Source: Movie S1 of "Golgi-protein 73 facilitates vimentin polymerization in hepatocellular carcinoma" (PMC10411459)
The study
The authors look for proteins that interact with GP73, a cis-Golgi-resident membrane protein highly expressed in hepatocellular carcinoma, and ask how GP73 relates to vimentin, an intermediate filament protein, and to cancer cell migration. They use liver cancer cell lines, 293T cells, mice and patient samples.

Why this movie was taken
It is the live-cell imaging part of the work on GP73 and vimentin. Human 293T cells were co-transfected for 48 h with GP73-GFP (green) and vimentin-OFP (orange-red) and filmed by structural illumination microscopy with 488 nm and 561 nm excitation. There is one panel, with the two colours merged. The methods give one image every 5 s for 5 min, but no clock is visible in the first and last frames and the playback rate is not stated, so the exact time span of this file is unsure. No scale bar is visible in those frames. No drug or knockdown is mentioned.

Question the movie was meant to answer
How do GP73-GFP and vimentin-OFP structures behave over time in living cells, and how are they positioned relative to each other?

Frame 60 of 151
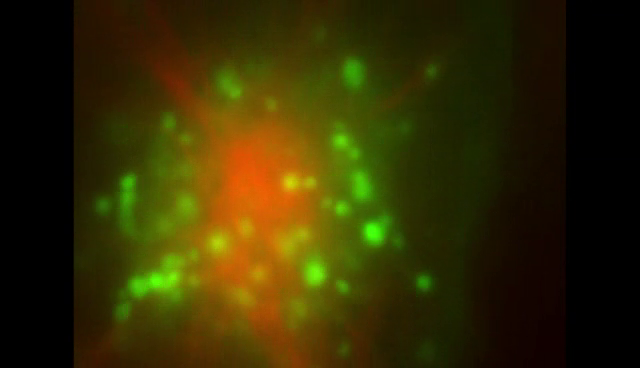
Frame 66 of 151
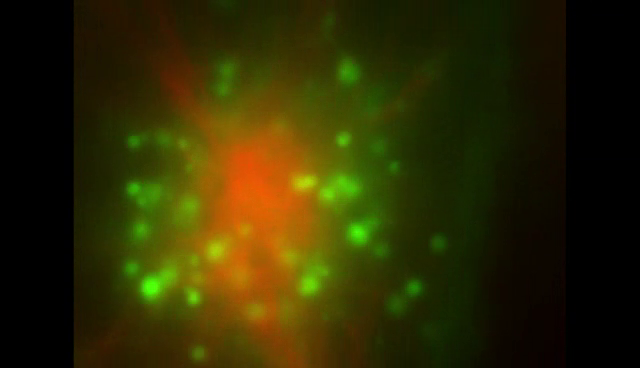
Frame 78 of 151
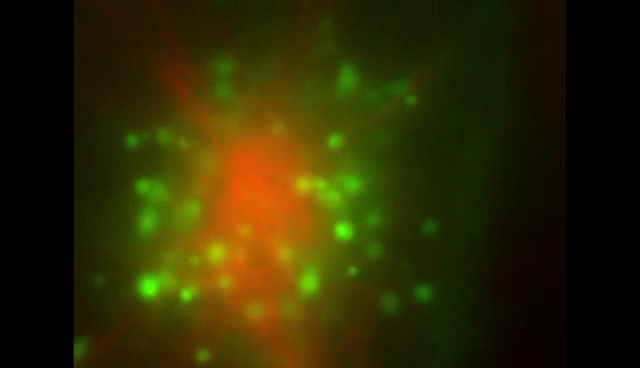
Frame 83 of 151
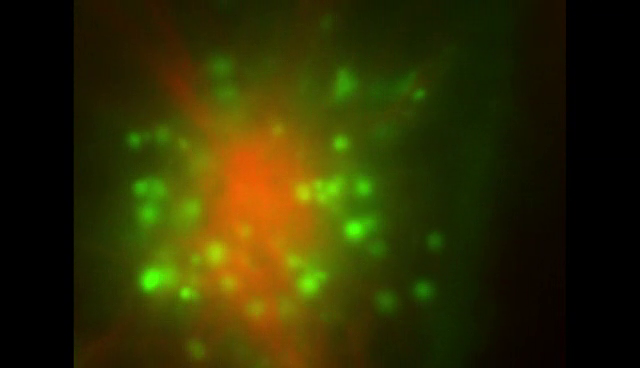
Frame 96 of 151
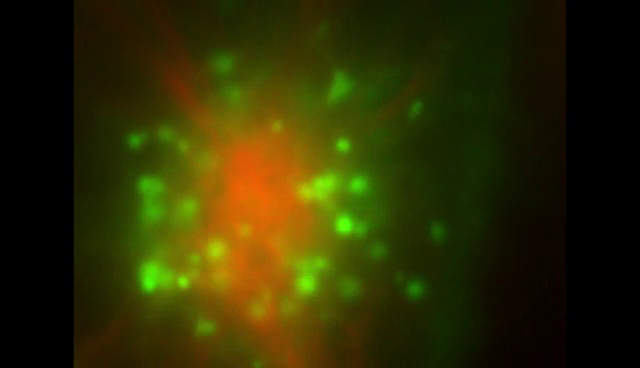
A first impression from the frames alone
The file plays its images out of order, so the apparent sudden scattering of GP73 carriers is an editing artefact. Nearly all GP73 compartments and the vimentin mass jump together at frames 60, 66 and 106. The image in 60-65 continues into 106, while 59 continues into 66. The block sizes (10, 1, 7 and 8 images) match images 10-19, 1, 20-26, 2-9 sorted as text. Vimentin-OFP is also brighter in the image that would be first, as expected if it later bleaches. Read as filed, the movie shows false dispersal, regrouping and a false reversal in carrier behaviour. About 26 distinct images at the stated 5 s would also cover only about two of the stated five minutes. The visible jumps are firm; the sorting cause is inferred.

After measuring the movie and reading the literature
Published movie plays its images in scrambled order
The 26 pictures in this one supplementary movie are almost certainly shown in the wrong order, so the sudden scattering and regrouping of the green vesicles is not cell behaviour; the paper's own time-stamped panels follow the restored order.

The cell in this movie holds dozens of green GP73 vesicles around an orange vimentin mass. As posted, the whole pattern jumps at frame 60, jumps back at 66 and jumps again at 106. This is not behaviour: the images are in the wrong order. The raw stack and file names are not available, so how it happened is inferred.

The file holds 26 images, each held for 5-6 frames. At 3 of 25 transitions the vesicle pattern correlates at only 0.20-0.40; the other 22 are at 0.72 or more. Frame 60 continues into 106 (0.84), 59 into 66 (0.86) and the last image into the first (0.84). A search for the smoothest order, given no rule, finds file images 11, 19-26, 1-10, 12-18 from red and from both colours; green alone gives the mirror chain with four end images differing. The same order ranks first in 8 of 8 tests on separate halves of the cell. Blocks of 10, 1, 7 and 8 are what text sorting gives for unpadded numbers followed by an underscore or letter.

Similarity cannot tell forwards from backwards, but the paper can. Fig. 4J shows this cell at 0 to 140 s. With each panel left out of the fit in turn, 6 of 8 panels match the image expected at 10 s per image, and 8 of 8 fall within one image of it; rank correlation with time is 0.994 restored and -0.443 as filed. The 60 s and 80 s panels both match image 8 best, and spots were read by eye. Panels reach only about restored image 15; later images rest on continuity.

Two side arguments of the first reader fail. The red excess in frame 60 is an offset that also lifts the empty corner, not bleaching. And the movie probably spans about 250 s, not two minutes; the text says 5 s for 5 min, so either images were skipped or the interval differs.

Raw frame difference alone would have misled: frame 129, where green dims, exceeds frame 106. Green spread is also not smooth in restored order; it falls from 115.6 to 111.2 px in one step late on, so I do not claim that nothing sudden ever happens.

In restored order a vesicle at the upper right first moves outwards along a thin vimentin-positive process (about 350,63 to 375,34 px over four images). This fits the authors' wording, but whether vimentin or microtubules carry it is untested. Their figure follows the restored order, so nothing here shows that their conclusion rests on the scrambling. The finding is a file error in one movie, useful to anyone tracking vesicles from it, with no new biology.

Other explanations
1. Filed order is true, with a stage or focus jump (about 1%). For: vimentin sits about 3 px lower or higher across the splices. Against: a jump would not make 60 continue into 106, 59 into 66 and the last image into the first, nor put Fig. 4J's 0 s at frame 60.
2. Real dispersal and regrouping (<1%). Same evidence against. It would have to return to near-identical vesicle positions in one step.
3. Blocks moved by hand or in video editing rather than by sorting (about 8%). Predicts the same splices but not the exact 10/1/7/8 pattern. Untested: no file names.
4. Restored order but time-reversed (<2%). Similarity cannot exclude it; Fig. 4J's labels run forwards (rank correlation 0.994).
5. Fig. 4J mislabelled, or my matching biased. This touches the 10 s estimate more than the order, which the pixels give on their own.

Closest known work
PMC10411459 (passages and figures opened): the source; same recording in Fig. 4J in restored order; the scrambled file is not mentioned. PMC10617613 (passages opened): nearest biology; vimentin and Golgi structure, with live imaging of real Golgi disassembly and reassembly over minutes; different marker and drug treatment, nothing on image order. PMC3226628 (abstract only): GP73/GOLPH2 traffics through endosomes, so moving GP73 vesicles are expected. PMC12271839 (notice opening only): retraction of another GP73 paper for duplicated panels, a different fault. Two searches for frame-order errors or corrections returned no comparable case. What is left as new is only that this particular file is mis-sorted.

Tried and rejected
Bleaching as arrow of time: rejected. 5 s per image: mean match to Fig. 4J 2.73 over seven panels (the eighth would need image 29) versus 3.80 at 10 s; the 10 s schedule on the filed order 2.47; steps of 1, 1.5, 2.5, 3 images per panel 3.19, 3.29, 3.30, 3.01; 0 of 20,000 random assignments reached 3.80. That map was fitted on the same spots, so I repeated it leaving each panel out. Raw frame difference as splice detector: rejected, frame 129 ranks above 106. Green spread as proof of smooth behaviour: rejected; even in restored order it drops from 115.6 to 111.2 px in one step between restored images 23 and 24. Full tracking of the upper-right vesicle: not possible, several vesicles appear later.

